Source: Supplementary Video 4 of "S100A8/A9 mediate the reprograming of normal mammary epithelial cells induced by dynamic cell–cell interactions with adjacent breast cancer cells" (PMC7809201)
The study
The authors put human MDA-MB-231 breast cancer cells together with human MCF10A non-tumorigenic mammary epithelial cells, in culture and in mice, and test whether and how the two kinds of cell affect each other.

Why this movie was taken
It is the in vivo part of the basic description, a companion to a movie taken one hour after injection. An equal mixture of MCF10A cells expressing GFP (green) and MDA-MB-231 cells expressing RFP (red) was injected into the ear skin of a mouse (called nude mouse in the results, C57BL/6 in the methods). The anaesthetised animal was imaged by laser-scanning confocal microscopy 24 h after injection. Single panel; host tissue is not labelled. Frames are 1 min apart; the printed clock runs from 00:00:00 to 00:38:00 and counts from the start of this recording. No scale is given.

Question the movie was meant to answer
How do the red and green cells behave in living ear tissue one day after injection, and what contact or exchange of material, if any, occurs between them?

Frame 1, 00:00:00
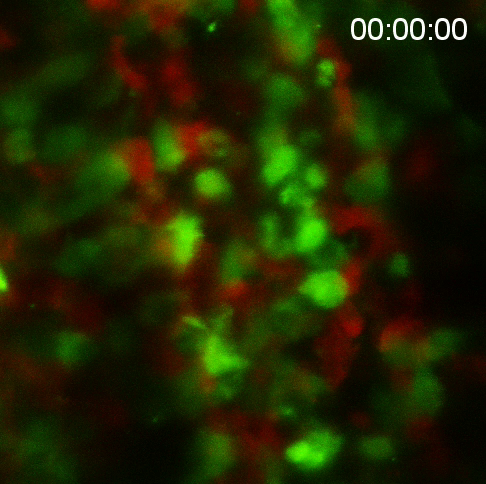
The ear skin now holds a mixed graft of two human mammary cell types, packed closely enough for direct contact. MCF10A cells (GFP) are epithelial and in culture normally adhere to one another through E-cadherin; MDA-MB-231 cells (RFP) are mesenchymal-like, weakly cohesive and migratory. Around them lie unlabelled dermal matrix, vessels and host cells, including phagocytes that could clear dying graft cells. The recording asks whether the two populations move, touch or pass material to each other, for instance by vesicles, thin membrane bridges or engulfment.

One day after injection, the populations are still intermingled. Many MCF10A cells are compact and rounded, as expected of cells not well spread on matrix, and some form a loose chain; a few are angular with short projections. MDA-MB-231 cells are more often elongated or curved, and several abut MCF10A cells directly. Small GFP-bearing bodies within the chain could be blebs, fragments of dying cells or small cell profiles. Beside one MDA-MB-231 cell, a mottled rounded body carries both signals, a candidate for uptake or transfer. Cells stacked in depth and out-of-focus light could give the same overlap, so one frame establishes proximity, not exchange; shared movement or a visible handover would be stronger evidence.

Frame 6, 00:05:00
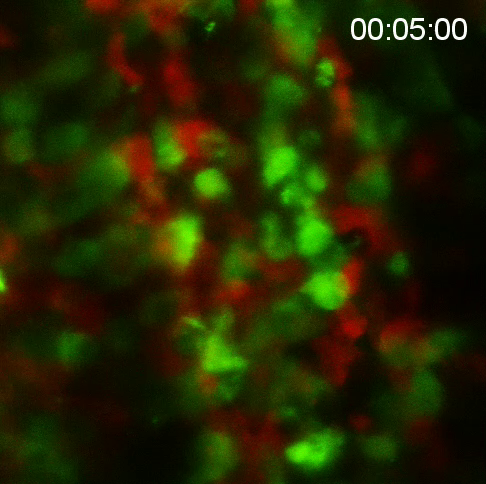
Most grafted cells hold their places over these five minutes. MCF10A and MDA-MB-231 cells keep the same neighbours, and the MCF10A chain neither breaks up nor closes ranks. This fits cells confined by dense dermis and by each other, and translocation, if any, is too slow to show yet.

In the unlabelled pocket beneath the arched MDA-MB-231 cell, beside the chain, GFP-bearing material that is faint at the start resolves into specks by about three minutes and persists. They may be tips of a thin MCF10A protrusion, shed vesicles or debris, possibly inside an unlabelled host cell. They lie close to the cancer cell, but no RFP-bearing cell visibly takes them up. Another small GFP-bearing speck lies just beyond the lower tip of a curved MDA-MB-231 cell and stays there, probably a loose MCF10A fragment.

One MCF10A cell loses its finely ragged edge within the first minute, while the whole tissue shifts slightly, so this could be tissue motion rather than membrane retraction. An MDA-MB-231 cell lower down looks more lobed, from membrane remodelling or a depth change. The mottled dual-signal body stays beside its MDA-MB-231 neighbour without a visible handover, so transfer remains unproven.

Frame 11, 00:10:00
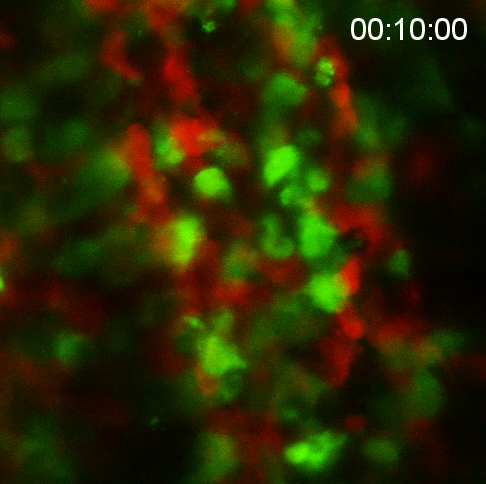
One MCF10A cell at the graft's lower end is pushing out a pointed projection toward a small, rounded MDA-MB-231 cell. The unlabelled gap between them roughly halves over these five minutes, through growth of the projection and a slight approach by the cancer cell. Actin-driven protrusion is the likely mechanism; the two do not yet touch.

The mottled dual-signal body beside its MDA-MB-231 neighbour also changes. Its rounded, hollow-looking outline is gradually lost: an upper part carrying both signals now lies flush against the RFP-bearing cell, while a dim, mostly GFP-bearing part lies below. The cancer cell could be pressing over or engulfing MCF10A material, or a dying cell could be collapsing, but a small change in depth could also rearrange this overlap. RFP signal rises by about 15% across the field, including areas without distinct cells, while GFP hardly changes, so brighter RFP is not by itself evidence of uptake. No GFP-bearing piece can be followed into the cancer cell.

Within the chain, one MCF10A cell becomes more angular, and its dimmer neighbour resolves into a curved, C-shaped profile around a dark centre, perhaps a vacuole or a fold. The specks beneath the arched cancer cell persist without visible uptake.

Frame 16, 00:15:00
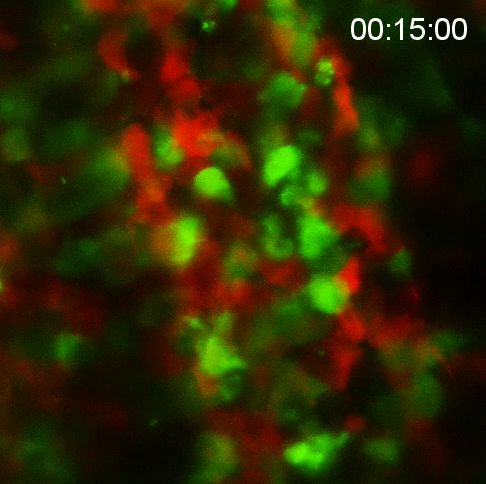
The MCF10A projection at the graft's lower end reaches the small, rounded MDA-MB-231 cell between about 00:12 and 00:15, closing the gap that separated them. This is a newly formed contact between the two populations, made mainly by the MCF10A cell extending. The tip ends at the cancer cell's edge, and no material is seen to pass.

A second contact changes at the tip of the curved MDA-MB-231 cell, where the GFP-bearing speck already lying beside it comes to overlap the RFP-bearing tip within about three minutes. The speck is probably an MCF10A fragment or vesicle touching or lying over the membrane; overlap alone does not show entry.

RFP-bearing material curves around the outer side of the dim, GFP-bearing part of the mottled body, leaving a cup-like profile. An early engulfing wrap or an overlying cell would look the same. Its brightening scarcely exceeds the RFP rise seen across the field, and the GFP-bearing part neither shrinks nor moves inward, so uptake is not shown. A fine, tapering RFP-bearing process near the graft's outer flank, in contrast, strengthens beyond the general rise, consistent with a thin protrusion extending or coming into focus. The C-shaped MCF10A profile persists, and most cells keep their neighbours.

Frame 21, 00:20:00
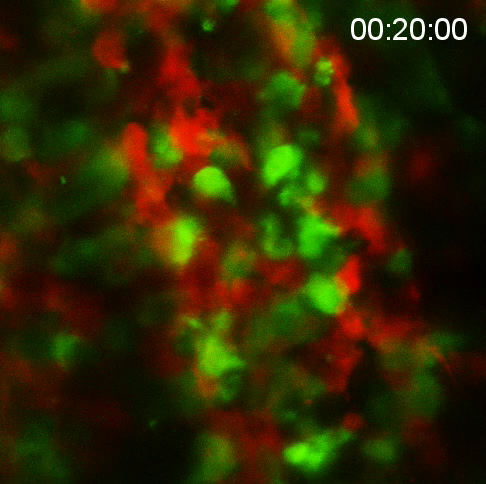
The curved MDA-MB-231 cell with the GFP-bearing speck at its tip shortens by roughly a quarter and rounds up, while cells around it hold position. The speck stays at the cell margin as that edge draws back, mostly late in the interval. This shared movement makes physical attachment more likely than chance overlap. Actomyosin contraction with loss of matrix adhesion could produce the retraction, although tilting of the cell in depth could also shorten its profile. The speck stays peripheral, so internalisation is not shown.

The MCF10A projection at the graft's lower end keeps hold of the small, rounded MDA-MB-231 cell, its tip becoming a narrow arm ending against it. The contact therefore outlasts first touch, but no GFP signal enters the cancer cell.

The RFP-bearing cup around the dim MCF10A material neither closes nor deepens, which weakens the idea of rapid engulfment. In the chain, the angular MCF10A cell develops a sharper corner pointing at the arched MDA-MB-231 cell, perhaps a small protrusion at their contact. Lower in the graft, a GFP-bearing speck creeps over a lobed, ragged-edged MDA-MB-231 cell and begins to move faster in the last minute. Most neighbours remain together, with local shape change outweighing migration.

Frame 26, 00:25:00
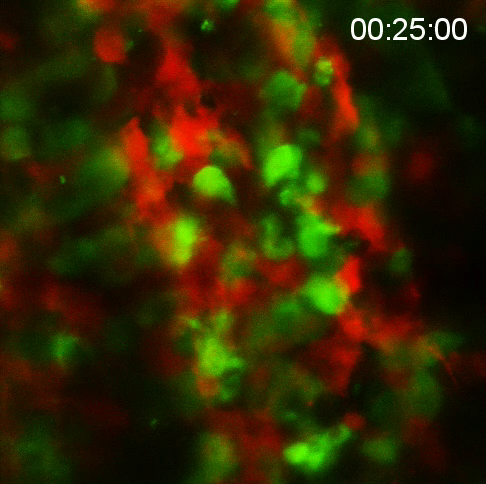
A GFP-bearing speck over the lower, lobed MDA-MB-231 cell is moving while the surrounding cells stay put: it travels across the RFP-bearing area to its margin within about three minutes, then lies in the unlabelled gap beyond. Its exit argues against lasting uptake by that cancer cell. At this pace, and with a change of direction, it is probably MCF10A debris carried by an unlabelled host phagocyte; a loose vesicle drifting or moving along the cell surface is also possible.

The tip speck followed earlier also moves. It lengthens and climbs the flank of its now rounded MDA-MB-231 cell, along the side facing a dark, unlabelled space, and by 00:25 lies at the upper part of that edge, partly clear of the cell. It is therefore not fixed to the tip and not taken in. Movement along the boundary fits debris carried by a host cell in that space, though sliding on the cancer cell's membrane would look similar.

The elongated MDA-MB-231 cell nearby reshapes its blunt end into a narrow point, mostly in the last two minutes, probably by actin-driven protrusion or local retraction. The MCF10A projection stays in contact with its small MDA-MB-231 neighbour, and the RFP-bearing cup and MCF10A chain barely change.

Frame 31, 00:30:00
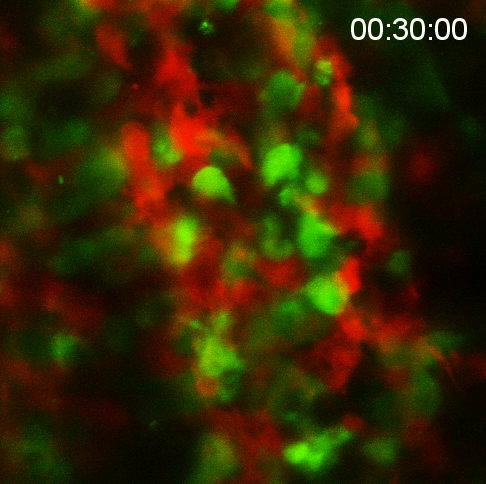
The elongated MDA-MB-231 cell loses its narrow point and may shed a piece of itself. Within a minute its end is blunt and smooth, with a small, thin RFP-bearing fragment just beyond it, while the cell body stays put. Cortical recoil after pinching off a retraction fragment would explain this, as would a host phagocyte nibbling the tip. Small RFP-bearing specks then appear farther away in the unlabelled space. At least one faint speck was there before the tip was lost, so the bright fragment seen at 00:29–00:30 probably, but not certainly, came from this cell.

At 00:29 a second RFP-bearing speck appears over the edge of a dim MCF10A cell beside that space, and it is already much fainter a minute later. This is a candidate for cancer-cell material reaching an MCF10A cell, but its arrival was not followed, and a fragment above or below the cell would look the same.

The curved MDA-MB-231 cell that had rounded up lengthens again, drawing out a tail over about three minutes toward the specks, so its rounding was reversible and not evidence of death. The GFP-bearing speck that climbed its flank now lies in the neighbouring dark space, without visible entry. The RFP-bearing cup and MCF10A chain hold steady, further weakening the case for rapid engulfment.

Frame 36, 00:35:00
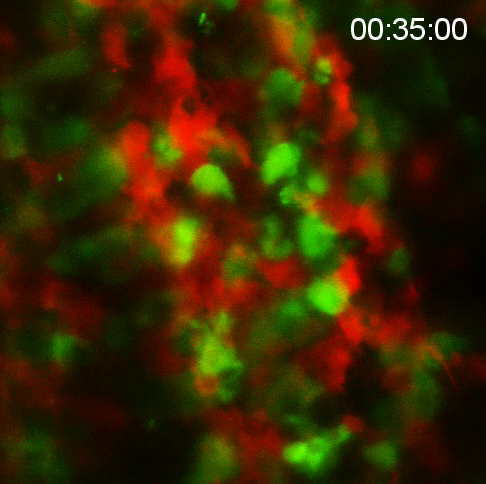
The RFP-bearing fragment, probably shed by the elongated MDA-MB-231 cell, keeps moving for two to three minutes until it meets the tail of the curved MDA-MB-231 cell. It then stops in the cleft between that cell's lower end and the dim MCF10A cell, without visibly entering either. This run and pause, while neighbouring cells hold position, suggests transport by an unlabelled host phagocyte, although movement along matrix, interstitial flow or capture by the tail could do the same. The second RFP-bearing speck, over the dim MCF10A cell, weakens further rather than accumulating there.

The elongated source cell broadens and becomes more lobed after losing its tip, consistent with cortical remodelling. Its larger MDA-MB-231 neighbour loses several spiky projections and gradually frames a dark, rounded space with a thin RFP-bearing rim. Protrusions may be closing around an unlabelled host cell or fluid-filled pocket, but a change in depth could produce the same ring; the space contains no clear GFP signal, so engulfment of MCF10A is not shown.

The MCF10A chain, the arm contacting the small MDA-MB-231 cell and most other mixed contacts persist, with shape change and debris movement still exceeding whole-cell migration.

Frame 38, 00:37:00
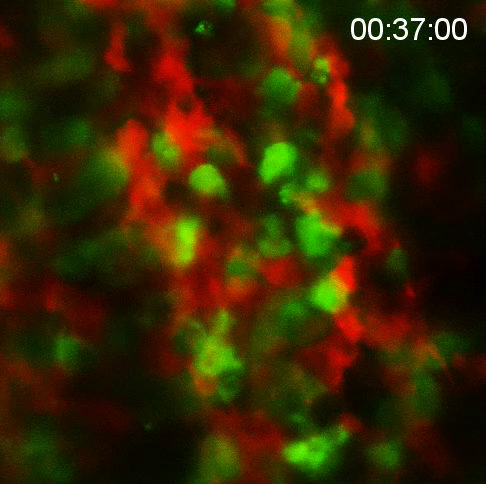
The tissue is disturbed over these two minutes: MCF10A profiles blur at 00:36 and sharpen again at 00:37, with parts of the graft displaced slightly and not all in the same direction. This is tissue motion with a probable change in depth rather than migration. That limits what the shape changes can mean: one MCF10A cell shows less of its tapered tail, the bright one at the lower end of the chain presents a smaller profile with wider RFP overlap, and the curved MDA-MB-231 cell abruptly appears as a narrow neck with a broad foot.

The shed RFP-bearing fragment stays beside that curved cell for one more minute, then can no longer be told apart as the foot broadens. The cell may have touched or captured it, but it could also have left the focal plane.

A small RFP-tinged patch becomes distinct within the bright part of the lower, lobed MCF10A cluster. It is a candidate for mixed content but equally explained by stacked cells, and a separate RFP-bearing body has abutted this cluster since the start. The cup still has not closed around its GFP-bearing material. The MCF10A arm still touches the small MDA-MB-231 cell, but transfer between the two populations remains undemonstrated.

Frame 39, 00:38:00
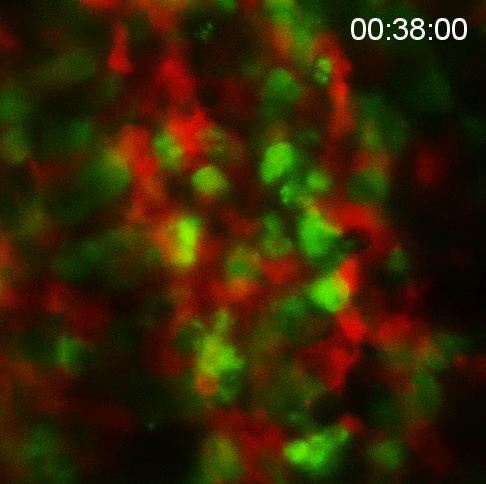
The MDA-MB-231 cells lose two of their most suggestive wrapping shapes within this last minute. The thin RFP-bearing rim around the dark, rounded space is no longer a closed ring, and the curved rim of the cup fades while the dim, mottled GFP-bearing material it bordered stays in place. A phagocytic cup that had sealed would be expected to keep its cargo enclosed, so neither shape supports completed engulfment. The fine RFP-bearing process on the graft's flank blurs in the same minute and the tissue shifts again, so further drift in depth is the likeliest common cause, though membrane retraction is possible. The RFP-tinged patch in the lower MCF10A cluster loses its sharp outline but keeps its share of RFP signal, so it remains unresolved between stacked cells and mixed content.

The MCF10A chain and most mixed contacts persist to the end, including the arm that an MCF10A cell extended to a small MDA-MB-231 cell. Over 38 minutes, the two populations live in close contact, with local protrusion, shape change and moving debris but little migration. Transfer remains possible but undemonstrated; slower exchange, or exchange completed before recording, cannot be excluded.

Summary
The graft places cohesive MCF10A cells and weakly adherent, motile MDA-MB-231 cells in direct contact within dermis. Both keep nearly the same neighbours from 00:00 to 00:38, and the MCF10A chain persists, so confinement and adhesion probably outweigh migration on this timescale. The clearest new contact is made by an MCF10A cell at the graft's lower end: it extends a projection that reaches a small, rounded MDA-MB-231 cell at about 00:12–00:15 and stays against it to the end. The MDA-MB-231 cells mainly change shape. One curved cell shortens and rounds by 00:25, then elongates again by 00:30. Another forms a narrow point and apparently sheds its tip around 00:26; a fragment, probably from it, then travels to the curved cell by 00:33. Two GFP-bearing specks move along or across cancer cells and leave their outlines between 00:20 and 00:26.

Cup-like and ring-like MDA-MB-231 profiles develop between about 00:10 and 00:35 but are lost by 00:38, when the mottled dual-signal body again resembles its appearance in the first ten minutes. This fits the imaging plane drifting and partly returning better than engulfment followed by release. The return is not complete: the angular MCF10A cell keeps its new corner. RFP signal also rises by about 80% across the field by 00:36, including areas without distinct cells, while GFP stays within a few percent, so RFP brightening alone cannot be read as uptake.

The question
The movie answers this partly. It shows clearly that, one day after injection, the two populations are intermingled, closely apposed and largely stationary, with MDA-MB-231 cells changing shape and at least one MCF10A cell reaching out to touch a cancer cell (00:05–00:20). It does not demonstrate exchange. The best candidates are the mottled dual-signal body with its RFP-bearing cup (00:10–00:35), the GFP-bearing speck at an MDA-MB-231 tip (00:12–00:21), an RFP-bearing speck over a dim MCF10A cell (00:29) and mixed-signal profiles within MCF10A clusters. None shows a followed entry: the cup fades by 00:38, the tip speck climbs the cell's flank and comes away, the RFP-bearing speck dims without a seen arrival, and overlap could come from stacked cells. The companion movie at one hour already contains cells with both signals, so overlap at 24 h need not mean that exchange developed over the day. Transfer before recording, slower transfer, or transfer of unlabelled material remains possible.

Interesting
1. An MCF10A cell, not the cancer cell, makes the most clearly followed new contact, and it lasts more than 20 minutes. I am confident of the approach and persistence, but not of whether it is adhesion, probing or chance. Label membranes and cadherins, use z-stacks, and compare how often each cell type extends toward the other.

2. An MDA-MB-231 cell apparently sheds a fragment, and RFP-bearing specks then reach another MDA-MB-231 cell and the edge of an MCF10A cell (00:26–00:36). This could be vesicle release, tip breakage or nibbling by a host cell. I am fairly confident of the movement, less so of the source, and not of the cause. Use a membrane marker, labelled host phagocytes and faster volume imaging.

3. GFP-bearing granules stay together and rearrange in an unlabelled space near the graft's upper edge, and other GFP-bearing specks move through or beside dark spaces bordered by MDA-MB-231 cells. They may be MCF10A debris inside host phagocytes. Confidence is low to moderate. Label host macrophages and neutrophils, add a cell-death marker, and test whether phagocyte depletion changes the movement.

